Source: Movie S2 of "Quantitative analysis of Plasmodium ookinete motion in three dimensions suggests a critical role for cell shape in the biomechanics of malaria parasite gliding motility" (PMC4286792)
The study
The authors film ookinetes, the motile stage of the malaria parasite that forms in the mosquito midgut, in three dimensions, track single cells and measure their paths. They also test what the actin motor and cell shape contribute to movement.

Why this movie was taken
It is part of the basic description of the plate-based assay. Plasmodium berghei ookinetes constitutively expressing GFP (green) were allowed to settle on and enter Matrigel (1:1 with ookinete medium) in one well of a 96-well plate; the caption mentions no drug or mutation. Confocal fluorescence, 20× objective, single panel, rendered in a gridded Imaris box. The methods give a 40 µm depth in 2.5 µm steps, one stack every 2 s for 10 min; the printed clock instead runs from 0 to 1 min 59 s over about 120 frames, so the true interval is uncertain. Scale bar 50 µm. The red-to-white bar at bottom right is labelled Time.

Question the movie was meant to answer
How do individual ookinetes behave in the gel over time, and what are the form, speed and direction of any paths they take?

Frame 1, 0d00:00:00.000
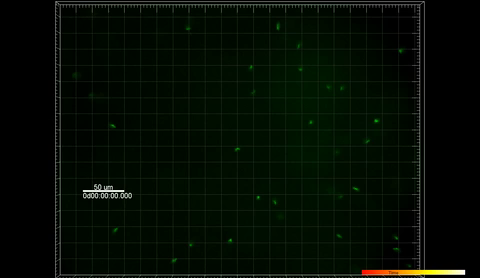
These are Plasmodium berghei ookinetes, the banana-shaped cells that form from the zygote in the mosquito's blood meal and must cross the midgut wall to become oocysts beneath its basal lamina. An ookinete has no flagellum. From other work, it glides using an actin-myosin motor anchored in the inner membrane complex under its plasma membrane, which drives surface adhesins such as CTRP rearward so that the cell moves apical end first. Subpellicular microtubules help hold its curved, polarised shape. Matrigel, rich in laminin and collagen IV, gives the cells a three-dimensional matrix to grip, roughly standing in for tissue they would penetrate. The experiment asks whether each cell moves there, how fast, and whether its path is straight, circular or helical.

At time zero about thirty parasites, counting faint ones, lie singly, mostly well spaced, across some 440 µm of gel, so each can be followed alone. Constitutive GFP fills them and marks position, not motor activity. Many are short rods or slight crescents up to about 10 µm long, pointing in varied directions with no common alignment. The rounder ones are probably tilted toward the viewer, and the faint ones probably lie at other depths or express less GFP. One frame cannot show which are gliding.

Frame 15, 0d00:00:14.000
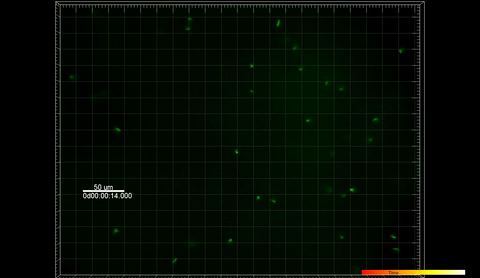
Some ookinetes are gliding while others hold still, so motility varies from cell to cell within the same gel. The isolated parasite near the left edge advances about 7-8 µm, close to a body length, roughly along its long axis, as expected if its motor pulls on matrix ligands. Others shift 4-6 µm in different directions, which rules out stage drift or gel flow, while several stay within a fraction of a micrometre, perhaps ungripped, resting or non-viable.

Movement also involves turning: the crescent near mid-field swings its concave side round and shortens to a compact form while shifting only about 4 µm, supporting the idea that rounder profiles are tilted cells. A curved body turning as it glides would look this way, but a helix cannot be read from such a short segment. One parasite brightens into view near the top and another fades near the bottom, probably changing depth.

The fastest glider would reach about 30 µm/min by the printed clock, about 16 at 2 s per stack, or 6-7 if 120 frames span 10 min. Only the last fits wild-type ookinetes in Matrigel in earlier work, which averaged 5.8 µm/min when filmed every 5 s for 10 min [PMC2742896] and 6.8 µm/min in another study [PMC3402405], so a true interval near 5 s is the likeliest.

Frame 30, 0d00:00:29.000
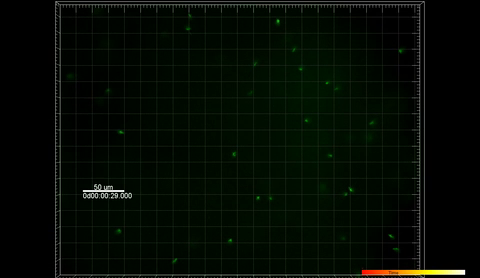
The gliding ookinetes are turning as they advance and moving through depth as well as across the gel, so their paths are three-dimensional. The mid-field parasite that had shortened to a compact spot lengthens again into a clear crescent while shifting about 4 µm. Its body therefore did not round up: a rigid curved cell swung from end-on or edge-on to side view. It regains an outline it showed about 22 printed seconds before, with its concave side facing the same way, after advancing about 5 µm. Because half a roll would flip the concavity, this looks like one complete turn, the motion expected on a helical path, although handedness cannot be read. Near the top, another parasite does the reverse, going from rod to bright spot.

Right of centre, one parasite sharpens out of a blur while another nearby blurs away; these opposite changes argue against bleaching and suggest movement in depth. The isolated glider on the left continues forward about another 5 µm, so its motility is sustained. Several others again stay in place, unchanged in shape, and may be non-motile or poorly gripped.

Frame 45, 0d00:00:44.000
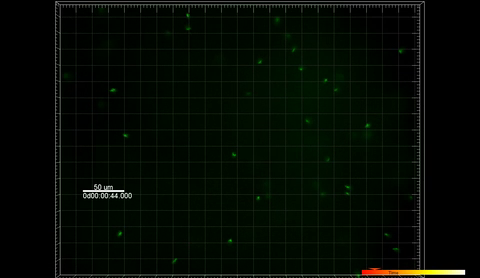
Gliding continues at a steady pace in the motile ookinetes, and their headings curve, so the motor keeps pulling while each cell's axis rotates. The isolated glider on the left covers about 6 µm, against 8 and 5 µm in the earlier intervals, with no sign of a pause. Several others move 5-6 µm in different directions. Right of centre, one swings from lying across the field to nearly upright as it travels about 6 µm and dims.

Two gliders toward the lower right are passing each other on roughly opposite headings, about 7 µm apart. Each stays separately visible and keeps going, with no rebound or pairing, so even at this range each cell steers by its own motor and curvature.

The mid-field crescent turns roughly a quarter turn almost on the spot, its concave side swinging round while it shifts only about 1 µm. It is probably pivoting, perhaps with poor grip at one end, so turning need not bring net progress.

Toward the bottom, one parasite blurs out within a few frames while its close neighbour stays sharp and still, which fits that cell leaving the sharply imaged depth. Several others remain fixed.

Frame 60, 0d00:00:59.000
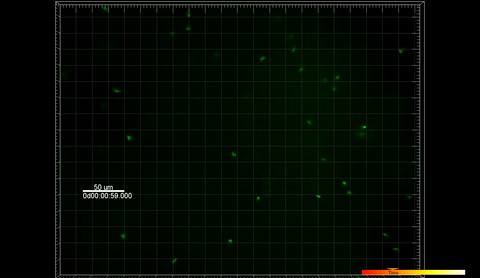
The motile ookinetes keep advancing while their bodies roll, the combination that would build a corkscrew path. Three well-separated parasites on the left each move about 5 µm, so sustained gliding is not peculiar to one cell. Right of centre, a dim parasite swings from nearly upright to lying across the field as it travels about 5 µm. If this is the cell that earlier turned the other way, its orientation is alternating, which supports a helix, though wide turning in one plane is not excluded.

Near the right side, another goes from rod to compact bright spot over about 4 µm, probably tipping end-on. Of the close pair, one turns and moves off about 6 µm while its neighbour moves only about 2 µm. Below and left of them, a blurred parasite sharpens steadily as it advances 6 µm, probably gliding into the sharply imaged depth.

The mid-field crescent now barely moves, so its pivoting has paused; several others remain fixed.

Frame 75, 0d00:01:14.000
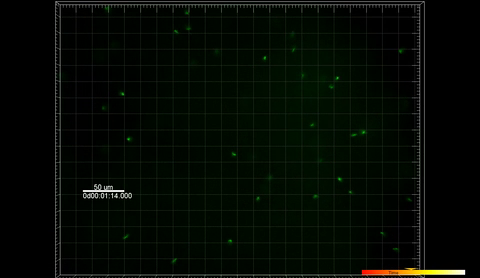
A stationary ookinete switches to gliding in this interval, so a cell that holds still need not be dead or unable to grip. In the upper right of centre, one that had moved only about 1 µm since the start lengthens, begins to turn and travels about 8 µm; what triggered it is not visible.

The established gliders keep rotating as they advance, and neighbours steer independently. In the pair near the right side, the bright, compact parasite opens into a crescent and then shortens again while travelling about 6 µm. Its blurred neighbour sharpens into a rod and glides about 9 µm on a different heading. They start within about a body length of each other without visibly deflecting or aligning, which suggests each cell's own motor and curvature set its course.

Left of them, a dim ookinete turns from oblique to upright to nearly crosswise over about 5 µm, again as a rolling curved cell would. Of the earlier close pair, one moves off another 7 µm while its neighbour shifts only about 2 µm.

Motility can also slow: one left-hand glider advances about 7-8 µm, but the one below it only about 2 µm. The mid-field crescent remains stalled, as do several other cells.

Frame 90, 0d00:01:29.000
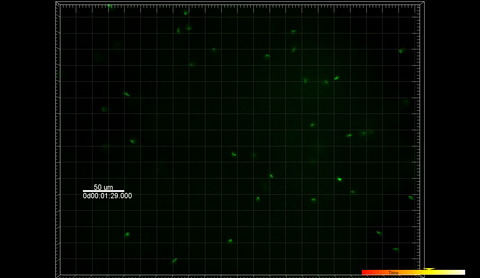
A clear repeat of body rotation comes from the dim ookinete right of centre that had only recently begun to glide: it goes from upright to crosswise and back to upright while advancing about 6 µm. A curved cell rolling as its motor drives it forward would cycle like this, strengthening the corkscrew reading. However, a half turn can restore a similar outline when the concave side is not clear, so this cycle alone does not prove a full turn, and handedness is not established.

Its neighbour glides about 8 µm and also changes profile, whereas the bright parasite beside them tips from spot to rod with almost no travel, so reorientation and progress can be uncoupled. One member of the pair that passed each other earlier also stops, brightening to a compact spot without net movement. On the left, two spots lengthen as they move about 5 µm each, again as tilted cells would.

The pair near the right side separates: one glides on about 6 µm while the other blurs out, probably leaving the sharp depth. Below centre, a blurred parasite sharpens early into a bright spot, probably entering it. The mid-field crescent and several others remain stalled.

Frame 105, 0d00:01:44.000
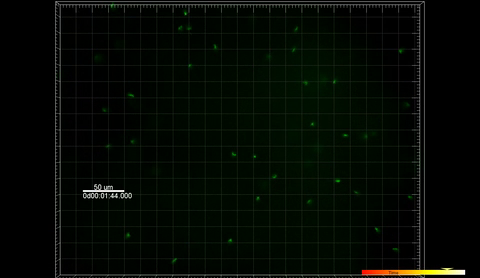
The motile ookinetes keep rolling, and one now shows the repeating sideways swing expected of a corkscrew path. The cycling parasite in the upper right of centre swings from upright through oblique to crosswise while its body drifts out and back by about 2 µm and advances about 3 µm. Similar swings peaked about 17 and 32 printed seconds earlier, while fixed cells wander less than 0.1 µm, so the cell is probably tracing successive helical turns. Handedness remains unresolved, because this view does not show which side of the turn is nearer.

The bright compact parasite lower down, one of the pair that passed each other earlier, opens into a crosswise rod while moving only about 3 µm. Its forward glide has largely stopped although its body still reorients. The tipped cell beside the cycling one, by contrast, now travels about 4 µm.

Movement in depth continues in both directions: beside the mid-field crescent, a blurred cell steadily sharpens into a compact spot, while a dim neighbour of the cycling cell blurs out, as does another nearer the top. The isolated left-hand glider also stops across the field and dims, probably stalling or turning along depth, while the one above it advances about 5 µm and reorients. The mid-field crescent and several others remain stalled.

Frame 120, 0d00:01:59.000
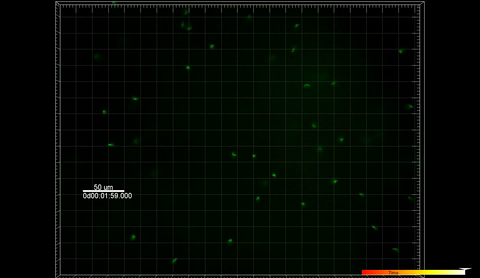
The ookinetes are still gliding and rolling as the recording ends, with no general slowing, so motor activity and grip have lasted in the population even though single cells have stopped and started. The clearest turn is in the upper right of centre, where the cycling parasite passes from a hooked crosswise form to upright, to oblique and finally to a crosswise crescent while advancing about 3 µm. Its sideways swing peaks again, about 17 printed seconds after the last, so complete turns are probably repeating. Below centre to the right, another glides about 8 µm, swinging from an oblique rod to crosswise and then shortening to a bright spot. Such ordered changes fit a rigid curved cell rotating as it advances. The corkscrew reading is well supported, although handedness remains unread.

Movement in depth again runs both ways: near the right side, blurred cells fade away while two others sharpen. On the left, the isolated glider resumes with about 4 µm of travel but stays blurred, and two others add about 6 µm. Their headings are only loosely similar, and cells on the right move other ways, so no shared direction or attractant gradient is evident. The mid-field crescent and several others remain fixed, leaving a mixed population of gliders and stalled cells.

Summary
GFP-filled ookinetes glide through Matrigel singly. From other work, an actin-myosin motor pulls surface adhesins rearward, and subpellicular microtubules hold the body curved. From the start, some cells advance while others stay put. The isolated left-hand glider covers about 13 µm by 0:29 and 12 µm more by 0:59, then only about 7 and 4 µm in the next two intervals: it stands still from 1:29 to 1:44, then resumes while blurring, so it slowed or turned into depth. The reverse also occurs: a cell in the upper right of centre moves only about 1 µm until 0:57, then glides to the end. A lower-right glider keeps about 6-9 µm per half-minute to 1:59, while its neighbour never leaves its place.

Gliders alternate between crescents, rods and compact spots, as rigid curved cells would if rolling. Others blur or sharpen as they change depth. The mid-field crescent makes about one turn by 0:29, pivots by 0:44, then stalls. At least six cells remain fixed to within about a micrometre, so gel flow or stage drift cannot explain the travel.

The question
The movie largely answers it. Cells either glide, stay in place, or switch between the two. Headings across the population share no common direction. Paths are gently curved, three-dimensional and probably helical: in the late-starting cell, sideways swings of about 1-1.5 µm, body angle and brightness all repeat about every 17 frames, and in an upper-left glider swing and angle repeat about every 19. Each repeat advances roughly 5-7 µm. Handedness is unread; the paper's tracked version of this recording (Movie S3) shows the field mirror-reversed, so the viewing side would have to be known first.

Steady gliders make about 23-37 µm net displacement across the gel, along paths of about 28-44 µm. Path speed is roughly 14-25 µm/min by the printed clock, 7-12 at 2 s per stack, or 3-5 if the movie spans 10 min. The last fits best, since published Matrigel averages are 5.8 µm/min [PMC2742896] and 6.8 µm/min [PMC3402405], and travel in depth is missed here. A turn would then take about 1.5 min.

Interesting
Two parasites toward the lower right come within about 7 µm near 0:47, then separate to about 35 µm by 1:59. Both stay resolved throughout and the authors' tracks also join them as crossing paths, so they passed each other rather than rebounding. Depth separation is unknown, so contact itself is not shown. Weak contact guidance is a guess; denser mixed-colour cultures could test it.

Some cells turn without progressing, including the mid-field crescent and one right of centre that wanders within about 6 µm. From other work, rounded pdeδ-mutant ookinetes rotate on the spot although their motor is active [PMC2742896], so rotation and advance can separate. Here uneven grip or a path along depth could do it. Reorientation is fairly certain, its cause is not. Full-depth tracking with varied laminin could separate these.

A cell that stays still for half the movie can start gliding, so a fixed cell cannot be scored as dead. Whether the switch reflects signalling, newly gained grip or gel structure is unknown; calcium or cGMP reporters would test it.

Parasites newly sharpen, notably on the left by 1:29-1:59, while fixed cells stay sharp, arguing against focal drift. In Movie S3 the marked cells rise from about 33 to 40. This could be continuing entry into the gel or exchange between depths; confidence is moderate that cells change depth, low about net entry. Depth-coded counts, with motor-inhibited controls, would test it.

